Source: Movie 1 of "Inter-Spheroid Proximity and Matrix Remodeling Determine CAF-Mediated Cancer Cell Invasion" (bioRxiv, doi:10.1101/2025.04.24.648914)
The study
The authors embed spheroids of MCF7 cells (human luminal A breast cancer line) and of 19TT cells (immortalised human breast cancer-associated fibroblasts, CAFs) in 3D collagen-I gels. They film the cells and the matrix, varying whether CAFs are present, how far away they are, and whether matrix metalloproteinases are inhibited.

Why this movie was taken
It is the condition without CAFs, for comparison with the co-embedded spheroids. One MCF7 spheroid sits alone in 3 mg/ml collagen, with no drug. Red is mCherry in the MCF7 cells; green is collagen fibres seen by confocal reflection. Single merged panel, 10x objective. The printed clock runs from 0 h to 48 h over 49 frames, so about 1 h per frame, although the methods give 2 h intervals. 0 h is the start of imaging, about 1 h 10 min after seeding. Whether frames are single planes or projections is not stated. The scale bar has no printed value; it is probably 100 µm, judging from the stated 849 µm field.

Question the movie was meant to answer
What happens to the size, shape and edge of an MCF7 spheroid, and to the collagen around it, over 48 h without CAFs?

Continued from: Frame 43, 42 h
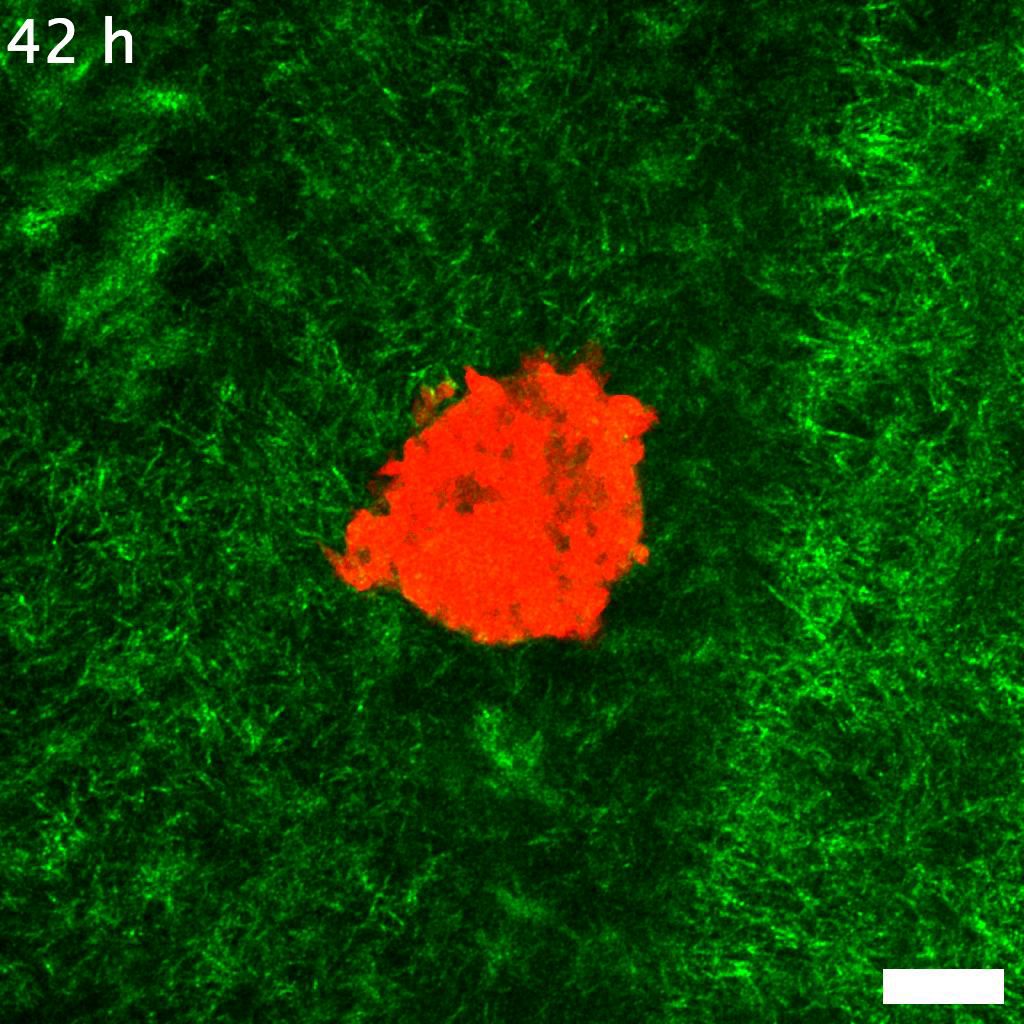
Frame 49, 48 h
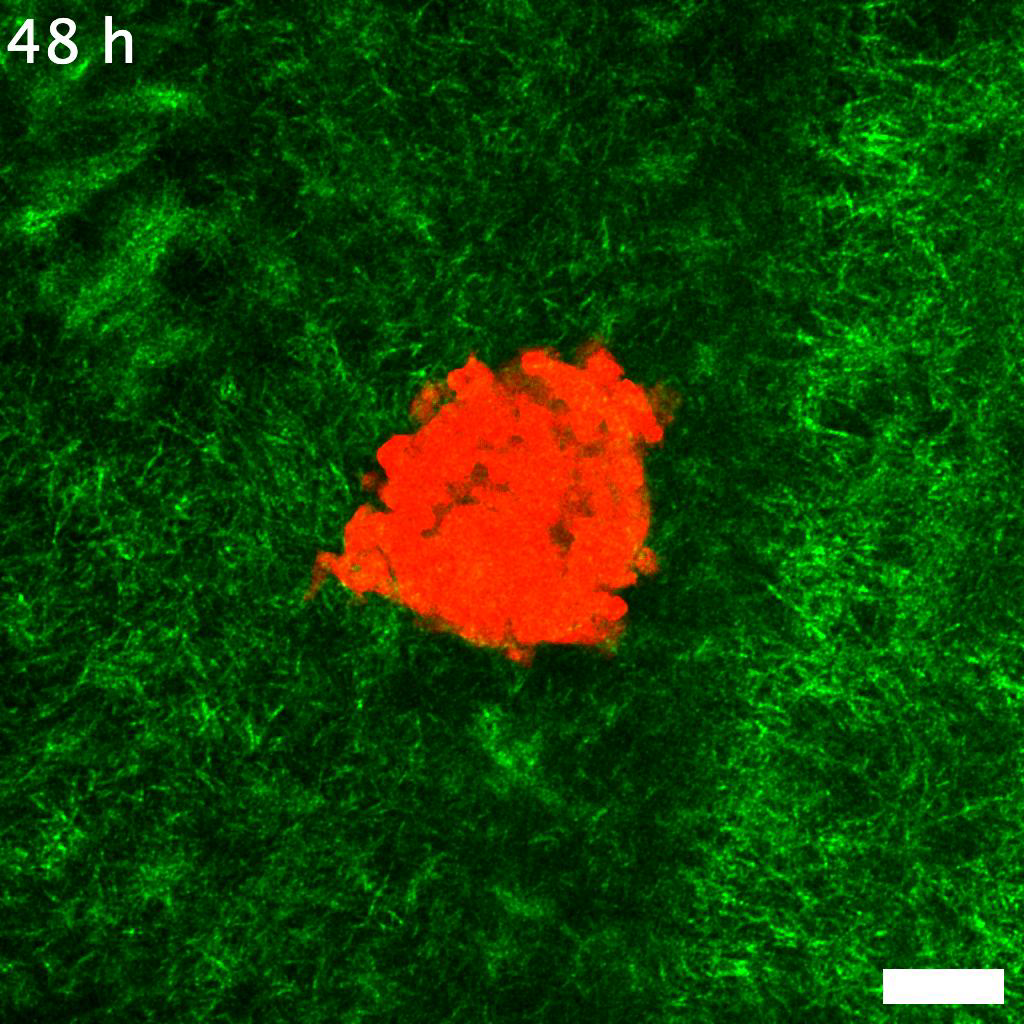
The MCF7 cells end the movie as one cohesive, expanding epithelium whose edge cells probe the collagen, almost all while staying attached. With its lobes the mass gains about 7–8% in diameter (roughly 234 to 252 µm if the bar is 100 µm). Since 0 h that is nearly 60%, or about a 2.6-fold rise in area and roughly four-fold in volume if depth grows equally. That would take two full doublings in 48 h, the fast end for MCF7, so flattening or spreading probably contributes; no division is resolved.

Most advance is by blunt, attached lobes on the upper flanks and lower corner, some by 20–30 µm. Thin protrusions are brief: a lower-margin spike appears at 45 h, lengthens until 47 h and shortens by 48 h, while one at the lower corner shows only at 46 h. The satellite's spike shortens to a blunt lobe by 45 h, then re-extends as a thin, bent process ending about 25 µm farther out than at 42 h, probably seeking integrin anchorage. In the notch above the satellite, a dim round body becomes distinct from about 44 h and looks separate from the margin at 47–48 h. It may be a shed cell, or a lobe joined to the spheroid out of plane.

The collagen shows no resolvable alignment or track, so any traction or proteolysis without CAFs remains weak or local.

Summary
MCF7 cells held together, probably by E-cadherin junctions, expand as one epithelial mass in collagen without CAFs. From 0 to 24 h the spheroid stays nearly round and grows slowly at first. A detached mCherry-positive body is briefly bridged to it at 10–11 h, lengthens, and is firmly joined by 16 h, so the satellite is probably living tumour cells, and its spur arose by joining rather than by outgrowth from the spheroid.

After about 24 h, and clearly by 36 h, surface cells form attached lobes. By 48 h the outline is angular, and the satellite carries a thin outward process. Several other spikes appear and retract within hours.

With its lobes, the mass rises from about 159 to 252 µm in diameter, nearly 60%, and its area in view about 2.6-fold, with two-thirds of the gain after 24 h. Equal growth in depth would mean a four-fold volume, or two doublings in 48 h. Proliferation alone would have to be fast, and 3D collagen restrains growth of luminal lines in other work (PMC6509437), so spreading or flattening probably contributes. No division is resolved. The broad collagen pattern persists.

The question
Largely answered for this one spheroid. Without CAFs it enlarges, changing from smooth and round (0–12 h) to bumpy (24 h), lobed (36 h) and angular (48 h). Its cells advance collectively over short distances, and I see no long strand and no confirmed single-cell escape, though a dim round body looks separate beside one flank at the end. It is therefore neither static nor strongly invasive.

The collagen shifts by about 8 µm as a whole, mostly in the first 24 h, which looks like gel settling or stage drift. Beyond that, I find no radial alignment or cleared track, and no displacement centred on the spheroid above 1–2 µm. In the paper's film with a CAF spheroid nearby, the same measurement finds collagen moving more than 10 µm toward the CAFs within 4 h, so CAF-scale pulling would have been seen here. Fine remodelling at the margin could be missed, and unknown depth sampling leaves volume uncertain.

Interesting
1. Surface cells become protrusive mainly after 24 h. They may need time to engage integrins or loosen cortical tension, though crowding by proliferation could also push them out. The delay is clear here but not general: in the paper's 24 h film of another, apparently larger, lone MCF7 spheroid, lobes and short spikes appear by about 8 h and area nearly doubles by 24 h. Starting size, surface state or gel may set the timing. Test with size-matched spheroids, proliferation block, β1-integrin blockade and actin imaging.

2. The tumour mass advances about 30 µm after 24 h while collagen just outside it moves outward by less than about 2 µm. The fibre pattern in the newly occupied strip becomes largely unrecognisable. Cells may slip between or over fibres, compact or degrade them right at the margin, or hide them optically. MCF7 cells are naturally short of MT1-MMP (PMC5070195), which makes bulk proteolysis less likely. Confidence in the small displacement is moderate, in the cause low. Test with fluorescent collagen, embedded beads, cleaved-collagen staining and MMP inhibition, in full z-stacks.

3. mCherry becomes brighter and more uniform until about 28–30 h, then levels off on the display, while dim patches persist inside. Reporter accumulation, bright cells entering the plane or more rapid growth of bright cells could explain this, and the dim patches may be low expressers, dead cells or gaps. Saturation hides the rise's size, and expansion continues after it levels off, so brightening does not explain the growth. Test with a nuclear label, viability dye and lineage tracking.

